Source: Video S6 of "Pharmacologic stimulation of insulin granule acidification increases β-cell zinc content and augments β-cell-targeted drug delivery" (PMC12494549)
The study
The authors look for compounds that change zinc content in insulin-producing β-cells, ask which signalling pathways are involved, and test whether this affects delivery of a zinc-binding drug.

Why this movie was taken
It is the DMSO (vehicle) control of a set in which the other movies have GR-46611, cAMP, ESI-05 (Epac2 inhibitor) or H89 (PKA inhibitor) added. Islets from Ins2-Cre; ROSA mT/mG mice were dispersed, plated in 384-well plates and left 24 h to attach. Green: membrane EGFP, marking β-cells. Blue: TSQ, a membrane-permeable dye that fluoresces when it binds zinc. Non-β-cells carry mTomato, but no red channel is listed for this movie. TSQ and vehicle were added together at time 0 and live imaging (Operetta CLS) started immediately, over 4 h. The legend says 50 frames; the file has 60, so the exact interval is unsure. Single panel; no clock or scale bar.

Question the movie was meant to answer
How does TSQ signal behave over time in vehicle-treated islet cells, as a reference for the drug-treated cultures?

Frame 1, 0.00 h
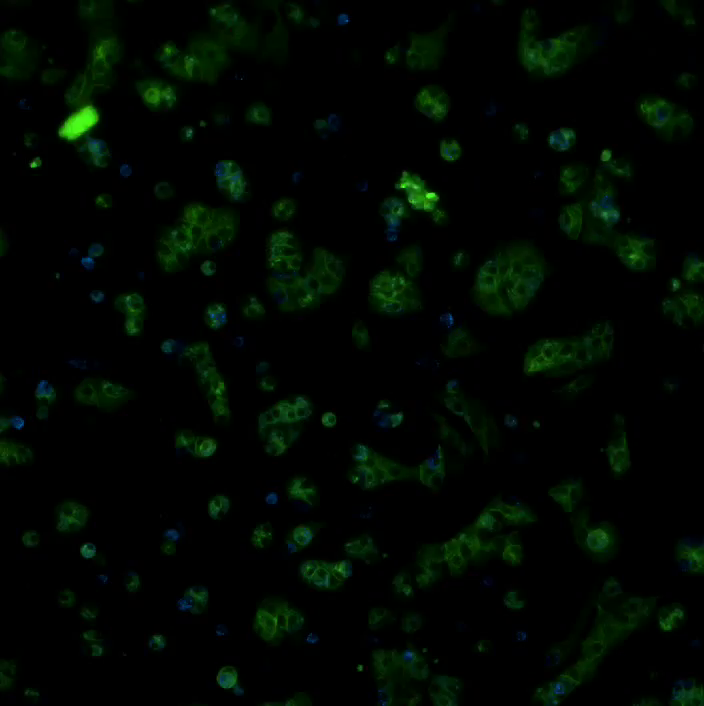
Pancreatic β-cells concentrate zinc more than almost any other cell: the transporter ZnT8 pumps it into insulin granules, where it holds insulin in crystalline hexamers, and exocytosis releases both. Cytosolic free zinc is kept very low by metallothioneins and transporters, so most of the zinc TSQ can reach in a healthy β-cell is probably granular, although TSQ can also bind protein-bound zinc. The related movies test whether GR-46611 and the cAMP effectors PKA and Epac2 alter this pool; here the cells receive only vehicle.

A day after plating, the β-cells have attached mostly as multicellular islands. Membrane EGFP outlines their shared borders around dark interiors, so they have kept or rebuilt cell-cell contacts, while other β-cells remain single and round. With TSQ only just added, most islands show little signal, which may reflect incomplete dye entry rather than low zinc. The strongest TSQ sits in scattered small, round cells and at a few island edges. Many of these cells have little or no EGFP; they could be non-β-cells, but they may equally be dying cells whose leaky membranes admit dye quickly and whose proteins have released zinc. A few intensely bright bodies show no cell outlines or nuclei, so they are unlikely to be living β-cells; they may be debris, or material added with the dye and vehicle.

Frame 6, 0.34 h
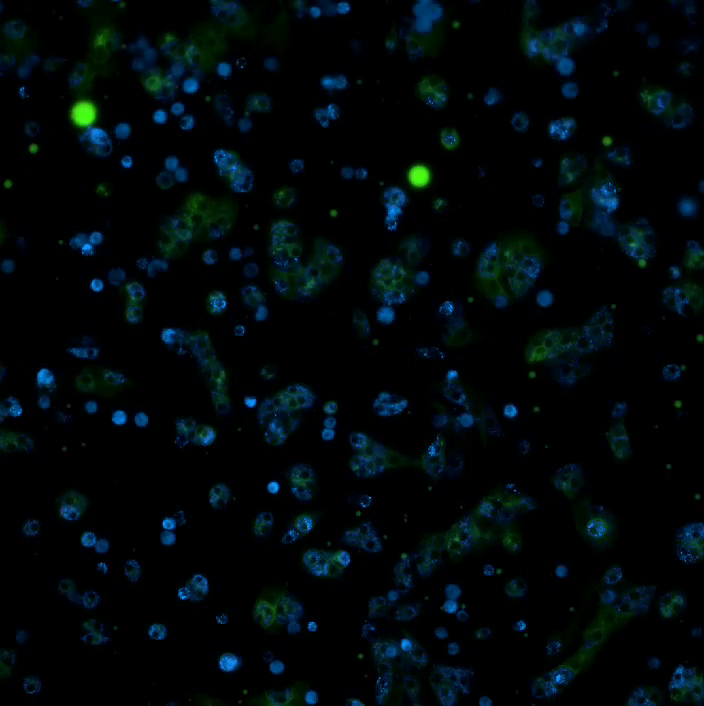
TSQ is crossing the membranes and binding zinc that was already in the cells, so the roughly fivefold rise in the islands over these 20 minutes probably reports dye loading, not zinc uptake. This supports the earlier suspicion that the dim islands were under-loaded. In attached β-cells, the signal builds up as puncta and cytoplasmic patches around dark nuclei, as expected for zinc in insulin granules or other vesicles. Single cells and small clusters brighten early, whereas parts of the larger islands stay dim, through slower dye access or lower accessible zinc.

Many round, EGFP-poor cells also become visible, several filled smoothly without a dark nucleus. Some brighten in place as dye enters, but others are bright in one frame where nothing was visible in the frame before, so loosely floating cells, probably dead or dying, seem to be settling already loaded. Defocus could hide granules in some of them.

The two very bright bodies round into smooth spheres within about 12 minutes. That liquid-like behaviour makes droplets or precipitate of dye or vehicle more likely than cell debris. Membrane EGFP drops to about half even where TSQ is scarce, probably from bleaching or focus drift.

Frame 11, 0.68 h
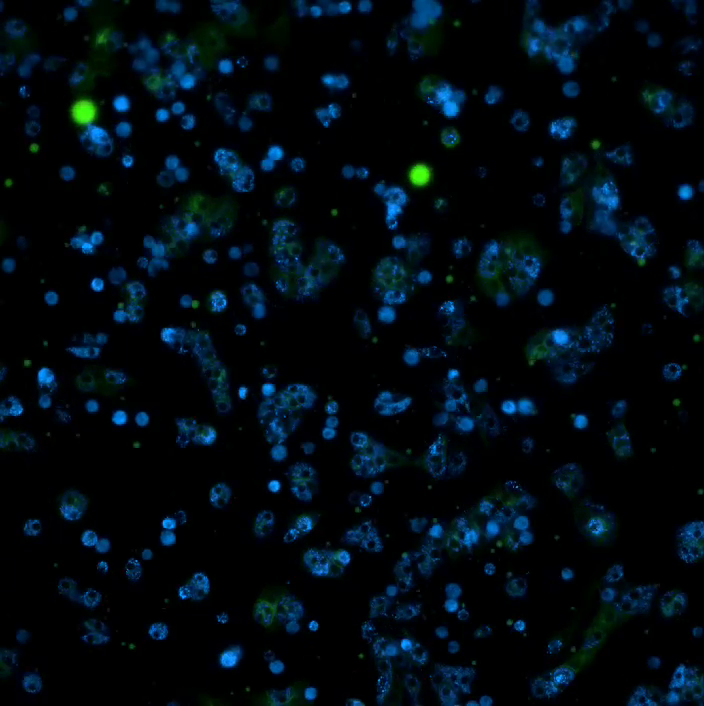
The attached β-cells are still accumulating TSQ signal in their granule-like puncta and cytoplasm, now deeper into the larger islands, while their nuclei stay dark. Their signal rises by more than half in these 20 minutes, so dye loading is well under way rather than finished, and the retained pattern suggests that zinc remains compartmentalised. Nothing here looks like abrupt granule emptying.

The sharper change is the appearance of about thirty more round, EGFP-poor cells, evenly filled with TSQ. They turn up singly or in small groups, each between one frame and the next, then stay close to where they appeared, gaining signal only slowly. Some lie on or against islands, others in space that was empty in these channels. Such sudden arrival suggests already-loaded floating cells, probably dead or dying, settling from the medium. Sudden membrane failure in unlabelled resident cells is possible but less likely. These cells would make whole-field TSQ overstate the zinc signal of living β-cells.

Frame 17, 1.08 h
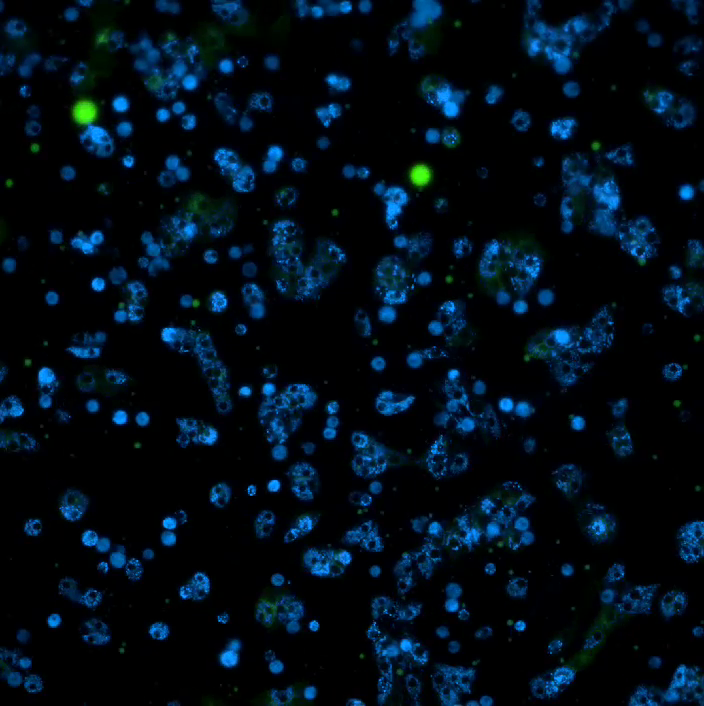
The attached β-cells are still gaining TSQ signal after an hour. Large islands and small clusters alike brighten by about a third over these 24 minutes, with denser, sharper puncta around nuclei that remain dark, while smoothly filled round cells gain only about a fifth. That difference argues against a general rise in illumination as the whole cause, although a small focus shift could sharpen the puncta. Slow dye entry into packed cells and their granules is probably the main cause. Gradual TSQ binding to protein-associated zinc, or some real zinc accumulation, could add to it. A steady baseline has therefore not been reached under vehicle, and net granule zinc loss is not evident, though low-level secretion could be hidden by the rise.

More than a dozen further round, EGFP-poor cells arrive already loaded, including one beside a single EGFP-positive β-cell and one against an island. That is fewer than in the previous interval, as expected if the floating pool is running down. They appear abruptly and then stay put, further supporting settling from the medium. The islands keep their shape and position, with no visible detachment or collapse.

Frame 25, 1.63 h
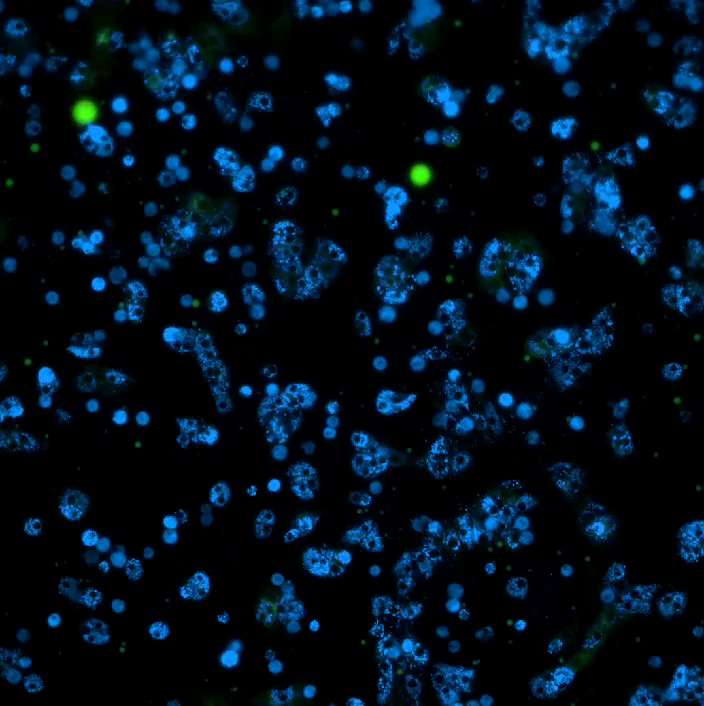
The attached β-cells are still gaining TSQ signal, but slowly and without any sudden step. Puncta merge into denser cytoplasmic patches in several islands and elongated clusters, while the nuclei remain dark, so accessible zinc still appears to be held outside the nucleus. Most resident smooth round cells barely change, which again places the rise in the living-looking β-cells. Continued dye equilibration with granular or protein-bound zinc remains the likeliest cause. Real zinc accumulation is possible, but TSQ alone cannot separate the two. For the drug-treated cultures, this means a slow rise in TSQ can occur without any drug.

More evenly filled, EGFP-poor round cells arrive: a small group beside an island by 1.29 h, then a bright single cell beside another cluster between 1.42 and 1.56 h. Each appears already loaded and then stays, as expected for settling cells. A few resident round cells shift slightly, consistent with weak attachment, whereas islands hold their shape and show no visible wave of zinc loss or death.

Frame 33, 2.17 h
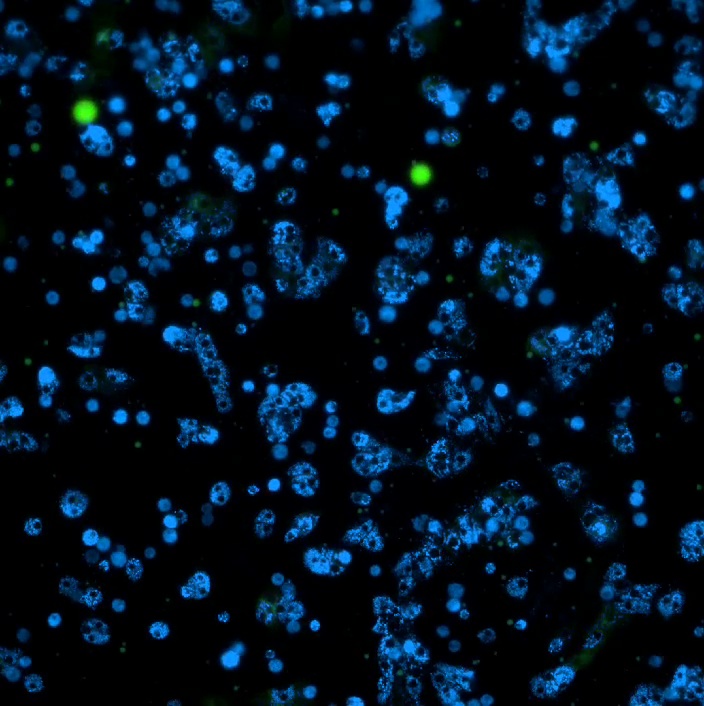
The attached β-cells are still gaining TSQ signal, but the rise keeps slowing: over these 32 minutes it is about 12%, compared with about a third between 0.68 and 1.08 h. Smooth round cells gain roughly half as much. Dye binding to accessible zinc is probably approaching equilibrium without having reached it, although a slow real gain in zinc would look the same. Granule-like puncta still surround dark nuclei, so zinc remains compartmentalised, with no visible sign of mass granule release or β-cell death under vehicle.

Smooth, EGFP-poor round cells keep arriving, at a much lower rate than in the first hour. By 1.83 h one appears in open space and a dimmer one lies against a granular single cell; between 2.10 and 2.17 h two more join the first. A faint diffuse haze beside that spot at 2.10 h could be these cells still above focus, which would favour settling over sudden membrane failure in place. Another bright round cell creeps by about two-thirds of a cell diameter, consistent with poor attachment, while the islands stay anchored.

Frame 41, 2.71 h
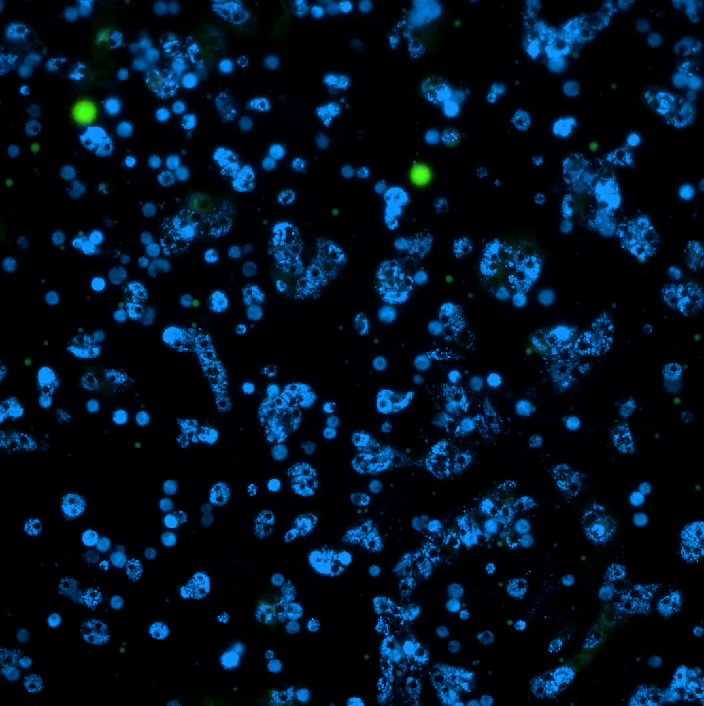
The attached β-cells are close to a level TSQ signal but still gain about 8% over these 32 minutes, as expected if dye and accessible zinc are nearing equilibrium. Puncta still surround dark nuclei in the islands, and no island dims or loses its granular pattern. Under vehicle the granule-like zinc pool therefore shows no net loss, although slow secretion matched by refilling would be hidden.

A few single cells and small clusters begin to round up. Spread, granular cells draw in their edges, lose roughly a tenth to a quarter of their area and look brighter, while nuclei stay visible. In two well-separated examples total TSQ hardly changes as the area falls, so the same zinc is probably packed into a thicker cell rather than zinc being gained. Weakening adhesion, or stress from dissociation, dye or light, could cause this.

The loosely held population also moves. A bright, smooth round cell creeps past a spread cluster by about three-quarters of its diameter in small steps, and others shift by different amounts while the islands stay put, which suggests weak adhesion with gentle fluid movement rather than active migration. A few more round cells appear, including one at the end of a short column and a small, dim one between clusters.

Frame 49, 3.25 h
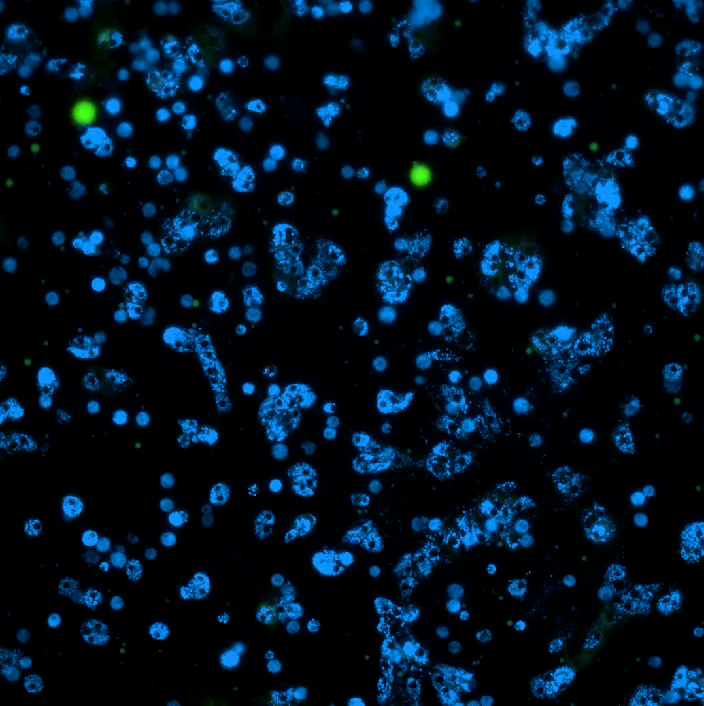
The attached islands now hold TSQ nearly level, gaining only about 3% in this half hour, with granule-like puncta still around dark nuclei. The rise has slowed at each step, which makes dye equilibrium with accessible zinc more convincing, although matched secretion and refilling remains possible. No large island abruptly loses its puncta or fills smoothly.

The small rounding cells go further. A compact cluster and two single or paired cells are by now about a quarter to a third smaller in area than at 2.17 h, and evenly bright; in the compact cluster the paired nuclei become hard to see, and a small oval cell turns rounder as its dark interior fades. Total TSQ in two of them is unchanged, so rounding that stacks cytoplasm over the nucleus explains this without zinc gain or release. Early death remains possible, and display saturation could hide nuclei in the brightest cluster.

The bright, smooth cell near the spread cluster slows, moving about a third of its diameter, but does not stop. Another round cell nearby hops about one diameter between roughly 2.85 and 2.98 h, leaving a speck behind, and then nearly stops, as expected for a weakly stuck cell that is dislodged. A short column of round cells also loosens. I see no clear bright new arrivals, so settling may be slowing.

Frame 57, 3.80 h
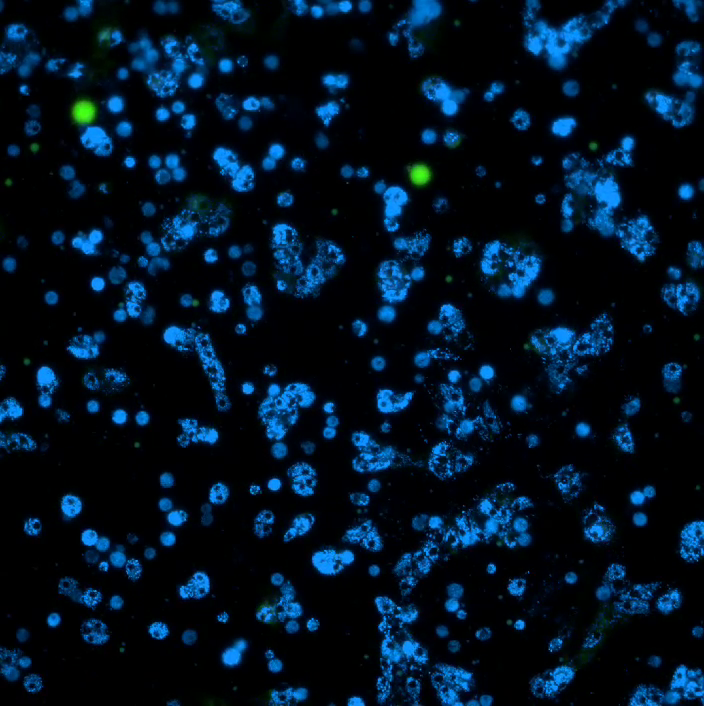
The attached β-cells end this interval, close to the end of the recording, with TSQ signal nearly level, only about 3% higher than at 3.25 h. Puncta surround dark nuclei in the islands and none empties or fills smoothly. Under vehicle, the baseline is therefore a rise that slows continuously and comes near to level only after about three hours, with zinc still compartmentalised in most attached cells. TSQ's persistence does not show that secretion stopped, since granule loss and refilling could balance. The cells and small clusters that had rounded up stay compact and bright; in one small single cell a dark nucleus is no longer distinct, though it has not burst or emptied.

Several separate round cells near the middle of the culture drift a short way in roughly the same direction while neighbouring islands hold position. That shared direction favours weak adhesion and gentle fluid flow over independent migration. A couple of dim, smooth cells also appear, one in open space between single cells and another beside a granular cell that has rounded up, so settling has not stopped, although the arrivals are now few and faint.

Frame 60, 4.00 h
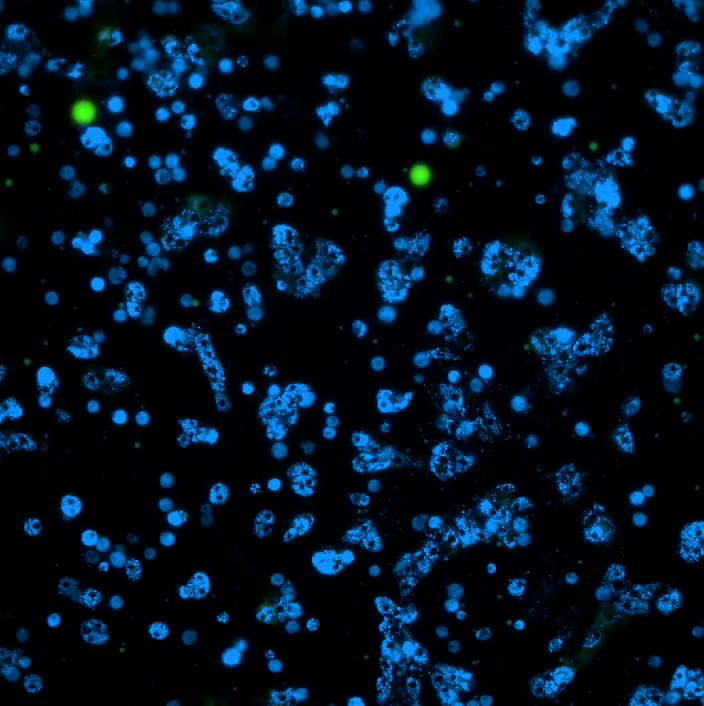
The system did not visibly change over these last 12 minutes. The attached islands keep their TSQ level, with granule-like puncta around dark nuclei, so zinc is still compartmentalised four hours after vehicle was added. I see no mass granule release and no clear new settled cells. A few bright, smooth round cells shift by a small fraction of a cell diameter, continuing the slight drift of weakly attached cells. Puncta in the thin, spread cells rearrange a little, perhaps through vesicle movement.

The brightest puncta and a few compact clusters reach the display limit, which could hide a continuing slow rise there. Most of the attached area is well below that limit and is steady too, so near-equilibrium between dye and accessible zinc remains the likeliest reading. Membrane EGFP is now too faint to confirm most cells as β-cells, and in other work α-cells also use ZnT8 to load zinc into granules (PMC4571871). A drug effect should therefore be judged as a departure from this slowing rise, measured per identified cell.

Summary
Β-cells store zinc with insulin in granules, and ZnT8 does the pumping. TSQ enters and fluoresces on binding this zinc, and can also bind zinc on proteins. At 0.00 h membrane EGFP outlined attached islands with little TSQ signal. By 0.34–0.68 h puncta and cytoplasmic patches surrounded dark nuclei, with larger islands lagging at first. In attached islands the signal then rose by about a third (0.68–1.08 h), 17% (to 1.63 h), 12% (to 2.17 h), 8% (to 2.71 h) and 3% per half hour (to 3.80 h), probably mainly through dye loading. Most attached cells kept zinc signal outside their nuclei, with no culture-wide loss.

From about 2.2 h a few single cells and small clusters rounded up, losing a quarter to a third of their area by 3.25 h and becoming evenly bright, while large islands kept their size. Meanwhile smooth, round, EGFP-poor cells accumulated, roughly three-quarters of them within the first 1.1 h, probably by settling. EGFP faded to less than half by 0.68 h, limiting β-cell identification.

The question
The movie answers this partly. In vehicle-treated islet cells, TSQ signal rises steeply early (0.00 to 0.68 h), then ever more slowly, and is close to level only after about 3 h, mostly in a granule-like pattern. There is no general decline, so a clear fall in a drug-treated culture would depart from this control, whereas a rise alone would not show zinc uptake. A second vehicle culture from the same paper also rises and slows over its four hours. So does the whole-field signal of the GR-46611 culture, so the direction of the whole-field trend cannot by itself reveal a drug effect. Dye loading, fading EGFP, settling cells and some saturation prevent a clean β-cell zinc measurement. The movie cannot test PKA, Epac2 or GR-46611 by itself.

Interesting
1. Some spread β-cell regions still showing EGFP stay TSQ-poor at 4.00 h beside punctate neighbours. They may have few zinc granules, perhaps through degranulation or dedifferentiation, or lie outside focus. The contrast is clear, its cause uncertain. Staining the same cells for insulin, ZnT8 and MAFA, with z-stacks, would test this.

2. A few small clusters and single cells round up between 2.17 and 3.25 h while large islands do not. In two measured examples total TSQ stays constant as area falls, so the brightening looks like the same zinc in a thicker cell. Fewer neighbours may weaken anchorage or make cells more vulnerable to dissociation, dye or light stress; confidence in the rounding is high, in its cause low. Shorter exposures, annexin V, a far-red death dye and no-TSQ or reduced-light controls would separate these causes.

3. Smooth round cells bind TSQ evenly, without visible nuclear exclusion, and gain little further signal after about 1 h. They are probably dying cells with zinc freed from compartments, though this is a moderate-confidence guess. A viability dye, mTomato imaging and the zinc chelator TPEN would test identity and zinc dependence; washing before imaging would test settling.

